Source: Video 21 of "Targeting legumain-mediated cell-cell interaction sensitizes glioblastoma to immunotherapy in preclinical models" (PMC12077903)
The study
The authors examine legumain (LGMN), a protease highly expressed by tumor-associated macrophages in glioblastoma, using patient single-cell data, cultured macrophages and tumor cells, and mouse models. They ask what it does in the macrophages and in the tumor cells.

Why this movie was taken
It is one of four (Videos 20-23) used to measure movement speed of human THP1 macrophages, differentiated with phorbol ester, given LGMN recombinant protein with or without the STAT3 inhibitor WP1066 or the GSK3β inhibitor AR-A014418. Which condition this file shows is not labelled; from the order it is probably LGMN protein alone, but this is unsure. Cells in a 96-well plate were imaged in an Incucyte every 15 min for 24 h (97 frames, single panel). The grey background is the cell image; coloured circles and lines are an overlay from TrackMate tracking software. The paper does not explain the colours, and they are not described as a fluorescent marker. No scale bar or clock is visible.

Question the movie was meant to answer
How do the macrophages move under this treatment, and how fast?

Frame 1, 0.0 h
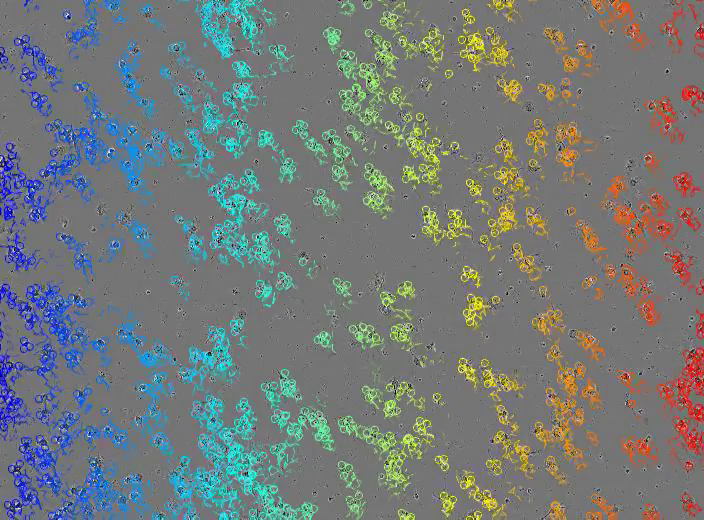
These are human THP1 monocytic cells that phorbol ester has pushed, through protein kinase C, into an adherent macrophage-like state that largely stops dividing. Such cells crawl by extending actin-rich protrusions, gripping the surface through integrins and pulling the rear in with myosin. Legumain is mainly a lysosomal asparaginyl protease, but it can be secreted, and in other cells it can signal through integrins. Added to the medium, it should be roughly uniform, so the test is mainly of speed rather than attraction to a source. WP1066 and AR-A014418 ask whether STAT3 or GSK3β carries any effect; this well probably received legumain alone.

At the start, the macrophages sit singly and in loose clusters with open surface between them, so many have room to move. At this magnification, spreading and protrusions cannot be judged. Circles crowd within clusters, so one cell may carry several detections.

Track lines are already drawn at time zero, so they probably include later movement and are not yet evidence of migration. Many run the same diagonal way from their circles; without a known gradient, a shared plate or stage shift could explain that as well as directed crawling. The overlay's colour follows position across the well, not cell state.

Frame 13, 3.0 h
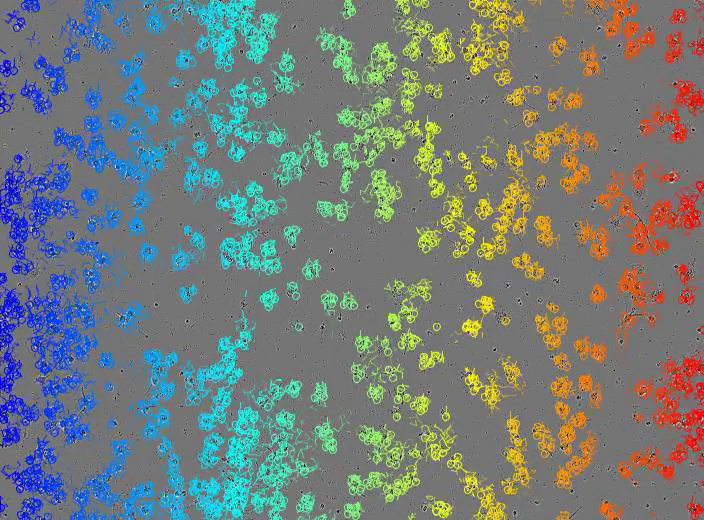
The macrophages mostly crawl locally over these three hours, without advancing together. Several isolated groups stay in place after the first hour, and open lanes between the larger clusters persist, while circles within and around clusters rearrange. This fits adherent cells that extend and retract protrusions and exchange neighbours but make little net progress; integrin grip probably holds them as actin pushes the edges, although neither is visible here.

The shared diagonal of the first tracks is gone by 0.5 h, replaced by short tracks pointing many ways. Between the first two images the specks on bare ground jump the same diagonal way as the macrophages, and smaller joint jumps follow until about 1 h. The whole view therefore moved; this was not directed crawling.

The rosettes of circles on lone macrophages also enlarge, mostly in the first hour. The cells may be spreading and gaining internal contrast, but focus could do the same. Because TrackMate may be linking parts of one cell, jumps between these spots, added to the shifts of the view, could inflate speed. Without an untreated well, a legumain effect cannot be judged.

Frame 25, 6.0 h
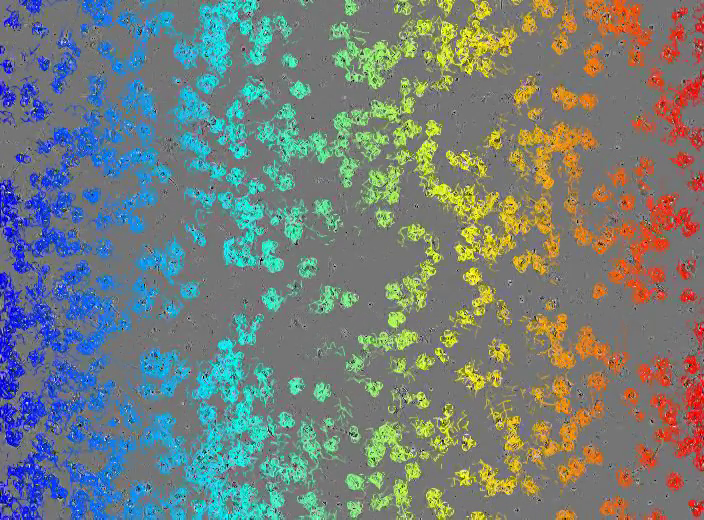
The macrophages keep crawling mostly locally, but some now cross open ground and join neighbours. The clearest is near the right edge: at 3 h a macrophage at the lower margin of a cluster is drawn out, with a long, thin strand of contrast behind it. The strand fades by about 3.75 h, and the cell crosses bare ground to touch another group by about 6 h, some three cell widths in three hours. This fits a front that protrudes while the rear stays attached and then lets go, though integrins and myosin are not visible. Meanwhile a lone macrophage nearby hardly moves, so motility differs greatly between cells.

Near the middle of the well, two groups that were separate at 3 h link into a curved chain, and on the crowded left side, open strips between clusters narrow, mainly after 4.5 h. A wide central lane stays open, and there is still no common direction. Adhesion between macrophages, local secreted cues or chance contact could each build such chains.

At 3.2 and 5.5 h cells and bare-ground specks jump together and return, so the aligned tracks there come from movement of the view. Circles become denser, especially on the left, yet lone macrophages no longer enlarge, so spreading alone does not explain it.

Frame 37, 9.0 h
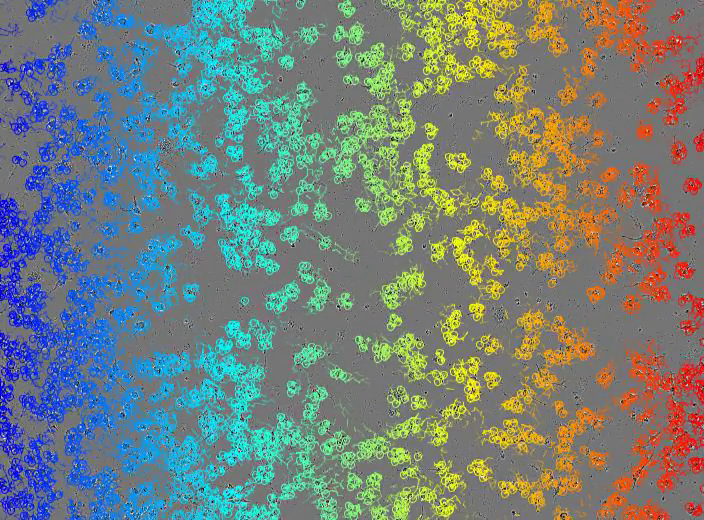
The macrophages continue to crawl locally, making and breaking contacts rather than advancing as a sheet. Right of centre, loose groups fill in to form a broad patch. Near the middle, an arc linked at 6 h separates into two compact groups by 8.5 h. The contacts are therefore reversible, which argues against strong, lasting cell-to-cell adhesion and fits random encounters, perhaps with weak adhesion or local cues.

The lane left of centre narrows but stays open, and an isolated macrophage beside it barely moves for three hours. Firm integrin attachment or weak polarity could explain that cell, but neither is visible. Thin, drawn-out contrast beside some cells suggests protrusions or trailing tails.

At 8.0 h many tracks align as the macrophages and the specks on bare ground shift together by about half a cell width, then return by 8.5 h. The view moved, not the cells, and the false step could inflate speed. Detections rise further although isolated macrophages keep the same size, so more cell-sized bodies are being marked. No division can be identified; arrivals, late detection of cells and spreading inside clusters are all possible.

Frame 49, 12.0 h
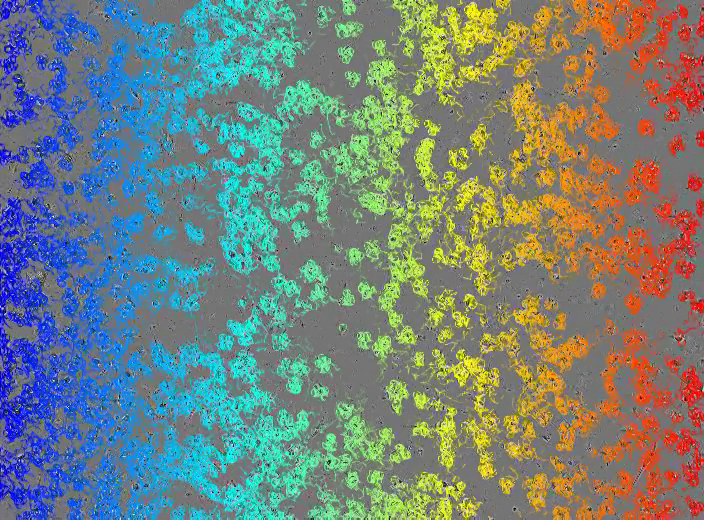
The macrophages keep rearranging at short range, with no shared direction and no obvious change of pace since legumain addition. Near the middle, the two groups left by the earlier arc meet again at about 10.5 h and form one continuous column by 12 h, with other macrophages joining its sides. Beside the left-of-centre lane, the lower cluster and the small groups above it close most of their gap over the same period, while the lane itself stays open. Linking, parting and linking again fits unguided crawling with changeable contacts, and shows that an earlier separation was not avoidance.

Toward the right edge, two isolated macrophages barely move in three hours, and their rosettes stay the same size. Single cells are therefore not visibly spreading or gaining many more spots, even as detections rise across the well. The extra circles are more likely to mark additional cell-sized bodies, whether cells crawling into view, cells not detected earlier, or some division; none can be identified as the source. Spreading within crowded clusters is still possible. Spot-to-spot jumps could still distort measured speed where cells touch.

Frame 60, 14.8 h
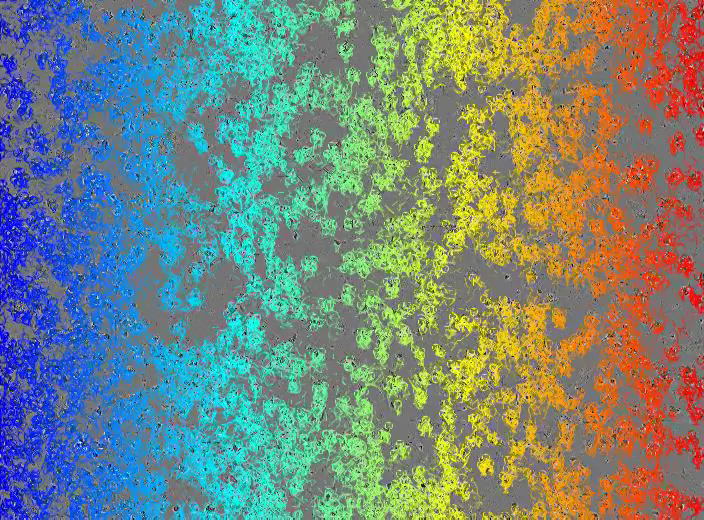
The macrophages are still crawling without a shared direction, but they now both fill and clear space. Near the middle, loose groups join into a continuous patch, mostly after about 13.8 h. To its right, the strip between the upper and lower clusters was already largely open; its end nearest the middle clears further by about 14 h as a bridging chain draws back to the upper cluster, leaving one small group behind. Added detections or spreading alone should not create a gap, so some cells have probably moved out or drawn in their edges. Actin-driven protrusion and myosin-driven rear retraction would do this, though neither can be resolved here.

On the far side of that strip, the lone macrophage that has kept its place since the start becomes joined to the upper cluster at about 13 h, so cells can stay put while their surroundings change.

Near the right edge, isolated macrophages hardly move and do not enlarge. Beside one of them, a drawn-out macrophage lies at about 13 h, and by 14.2 h two separate bodies are there. This could be two cells meeting and parting or, less likely after phorbol ester, a division; the images are too far apart to decide. Measured speed may mix crawling with switches between spots.

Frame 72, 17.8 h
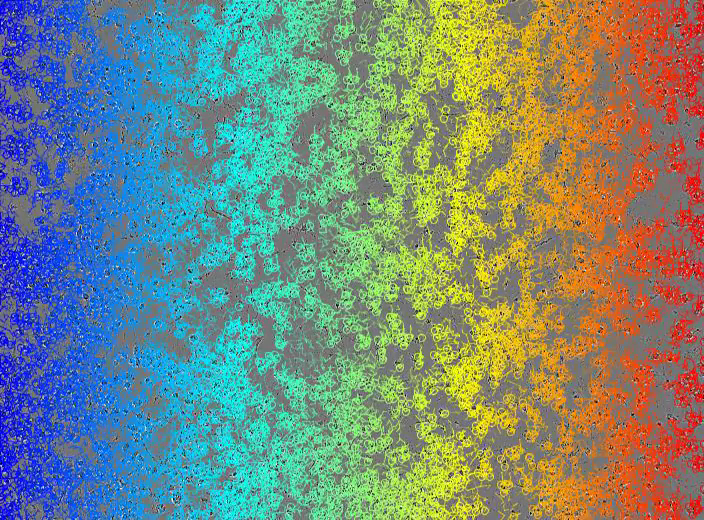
The macrophages are now covering more of the open ground from several sides, which fits unguided crawling rather than a shared advance. The left-of-centre lane, open since the start, narrows after about 16.2 h and is reduced to patches. Right of centre, groups bridge the strip whose end had cleared by about 14 h, so that clearing was temporary. Some gaps persist, and a few isolated groups at the right edge remain nearly in place. Near the middle, a small clear pocket begins to widen as this happens, so filling is not uniform.

Within the strip right of centre, a long, thin streak of contrast appears by 16.2 h and persists to 17.8 h. It is probably a macrophage stretched between a leading protrusion and a still-attached rear, perhaps because myosin retraction or integrin release lags, but its identity is unproven.

Detections keep multiplying without identifiable division. The lone macrophages that could be followed to about 15 h had not enlarged, so flattening of each cell is unlikely to be the whole reason; more bodies marked, by arrival, later detection or some division, probably contribute. Greater coverage therefore does not show that legumain made the macrophages faster.

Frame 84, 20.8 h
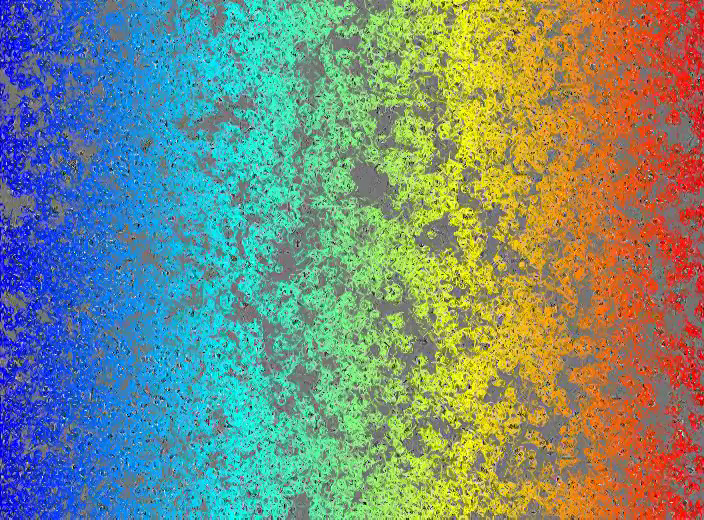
The macrophages are closing much of the remaining open ground while keeping a few pockets clear, so they are still rearranging locally without a common front. Toward the right edge, once-isolated groups merge with their neighbours, mostly by about 19.2 h. Left of centre, a clearing survives until about 20.2 h, then shrinks. Near the middle, a small gap widens early and stays open to 20.8 h, so cells beside it have probably moved away or pulled in their edges.

That pocket stays nearly free of detections while tracks thicken around it, so specks on bare ground cannot explain much of the filling. With few lone macrophages left to measure, this stage cannot show whether cells are spreading under crowding, whether more have been marked, or both; no division can be identified.

In other migrating cells, including fly macrophages, contact can make cells retract and turn (PMC4398973). Crowding may similarly limit net travel here, but individual paths are now too tangled to test it. Measured speed is probably least trustworthy at this stage, because tracking can easily switch between neighbouring spots.

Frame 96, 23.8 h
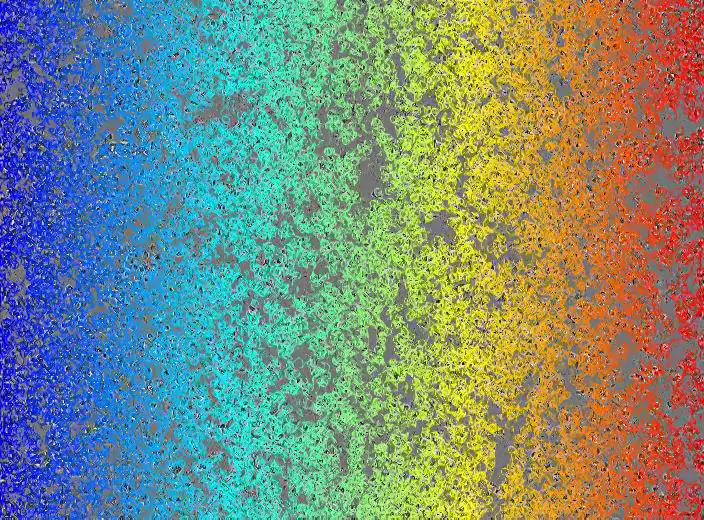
The macrophages end the day as they began, exchanging ground locally without a common direction. Near the middle, the pocket that stayed open earlier persists to 23.5 h, then narrows, while the ground just above it, already opening at 20.8 h, is widest at about 23 h. Below and to its right, a clearing around small groups shrinks by about 22.8 h but keeps narrow pockets. Opening and filling this close together suggest that neighbouring cells protrude and retract independently, probably through actin-driven extension and myosin-driven withdrawal, rather than following a legumain gradient.

From about 22 h the track lines thin across the field, fastest in the last hour. This is probably not a change in the cells: if lines include later positions, they must shorten as the recording ends. Equally, my earlier readings of coverage may have counted drawn paths as occupied ground.

No sustained acceleration is evident, but a speed cannot be read from these tangled tracks. Whether legumain acts through STAT3 or GSK3β needs the untreated and inhibitor wells, tracked identically with one spot per macrophage.

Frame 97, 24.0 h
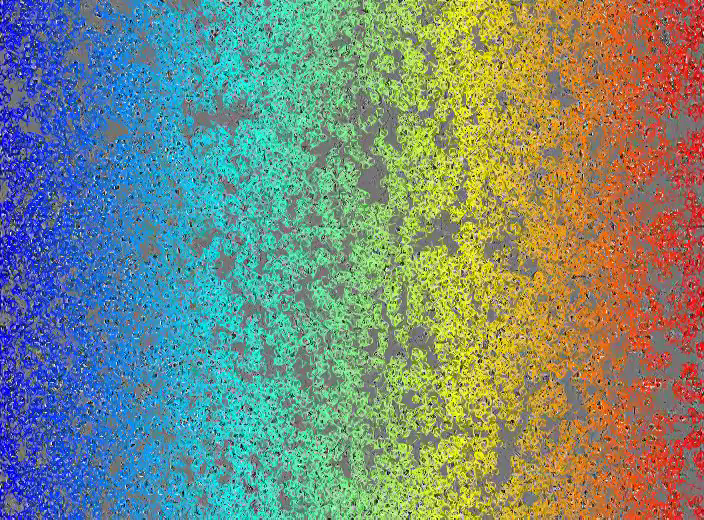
The macrophages show no clear change of behaviour in this last 15-minute step. The larger open pockets near the middle and toward the right edge stay in place, as expected for adherent cells that shift only a little between images. Some smaller gaps right of centre look wider and rounder, but track lines have also thinned there, so retraction of cell edges need not be the cause.

With circles now standing out more clearly from the lines, detections alone still cover most of the ground. Drawn paths therefore explain only part of the filling. Because lone macrophages kept their size for as long as they could be followed, enlargement of each cell probably does not explain the rest by itself. Cells may have moved into view, been detected late or, in part, divided, and crowded cells may have spread; the circles cannot give a cell count.

Over the day, the macrophages rearranged locally, unevenly and without a shared direction, with a few cells making clear crossings. The other wells of this set fill in the same way, so the filling itself is not a mark of one treatment. Whether legumain made these macrophages faster remains undecided.

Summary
Phorbol ester makes THP1 monocytes adherent and macrophage-like. Such cells crawl by actin-driven protrusion, integrin grip and myosin-driven rear retraction; none of this machinery is resolved here. Legumain dissolved in the medium should offer no lasting gradient.

At 0 h the macrophages sit singly and in clusters with open ground between them. From 3 to 6 h one macrophage leaves a cluster near the right edge, trails a thin strand, and crosses bare ground to another group, while a lone cell nearby keeps its place until about 13 h. Near the middle, two groups link into an arc by 6 h, separate by 8.5 h and meet again from about 10.5 h. By about 14 h the end of a strip right of centre has cleared, and it is bridged again by 17.8 h. By 20.8 h detections cover most of the ground, and a few pockets near the middle stay open to 24 h.

The macrophages therefore move unevenly, making and losing contacts without a shared front. Rising coverage is not explained by each cell enlarging, since lone macrophages keep their size after the first hours; arrival, later detection, some division and spreading in crowds remain possible.

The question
The movie answers this partly for how the macrophages move, and hardly for how fast. They mostly crawl over short distances, in varied directions and unequally from cell to cell. The best single case travels about three cell widths in three hours, roughly one cell width per hour, whereas the lone cell beside it made almost no net progress in 12 h. The jumps near 0, 3.2, 5.5 and 8 h are movements of the view, because specks on bare ground jump with the cells.

A typical speed cannot be read: there is no scale bar, several circles can mark one cell, jumps of the view add false steps, and tracks tangle after about 15 h. No sustained acceleration is evident. Legumain increases migration of human monocytes in earlier work (PMC6539540), but the condition here is uncertain, and any legumain, STAT3 or GSK3β effect needs identified comparison wells.

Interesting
1. The marked area nearly triples by 15 h, yet lone macrophages do not enlarge after the first hours. More cells may have entered view, settled or been detected, some may have divided, or cells may spread only when crowded. A small subset of THP1 cells may resist phorbol ester (PMC7347797), but division alone would have to be fast. The other wells of the set fill similarly, so the treatment is an unlikely cause. Nuclear labelling with EdU would count cells and reveal DNA synthesis; a membrane dye would measure spread area.

2. Contacts are reversible, and pockets open and persist beside crowded cells, notably near the middle from about 18 to 24 h. Cells may retract and turn after contact, or gaps may arise by chance. I am fairly sure of the pockets, but unsure of the mechanism. Sparse labelling at one-minute intervals, compared with simulated random walks, would separate these.

3. Some isolated macrophages hold their place for many hours while others cross open ground. They may differ in differentiation, integrin adhesion or response to legumain. I am sure motility is uneven, and one cell kept still for about 13 h. Tracking labelled nuclei, then staining the same cells for vinculin and active integrin, would test this.

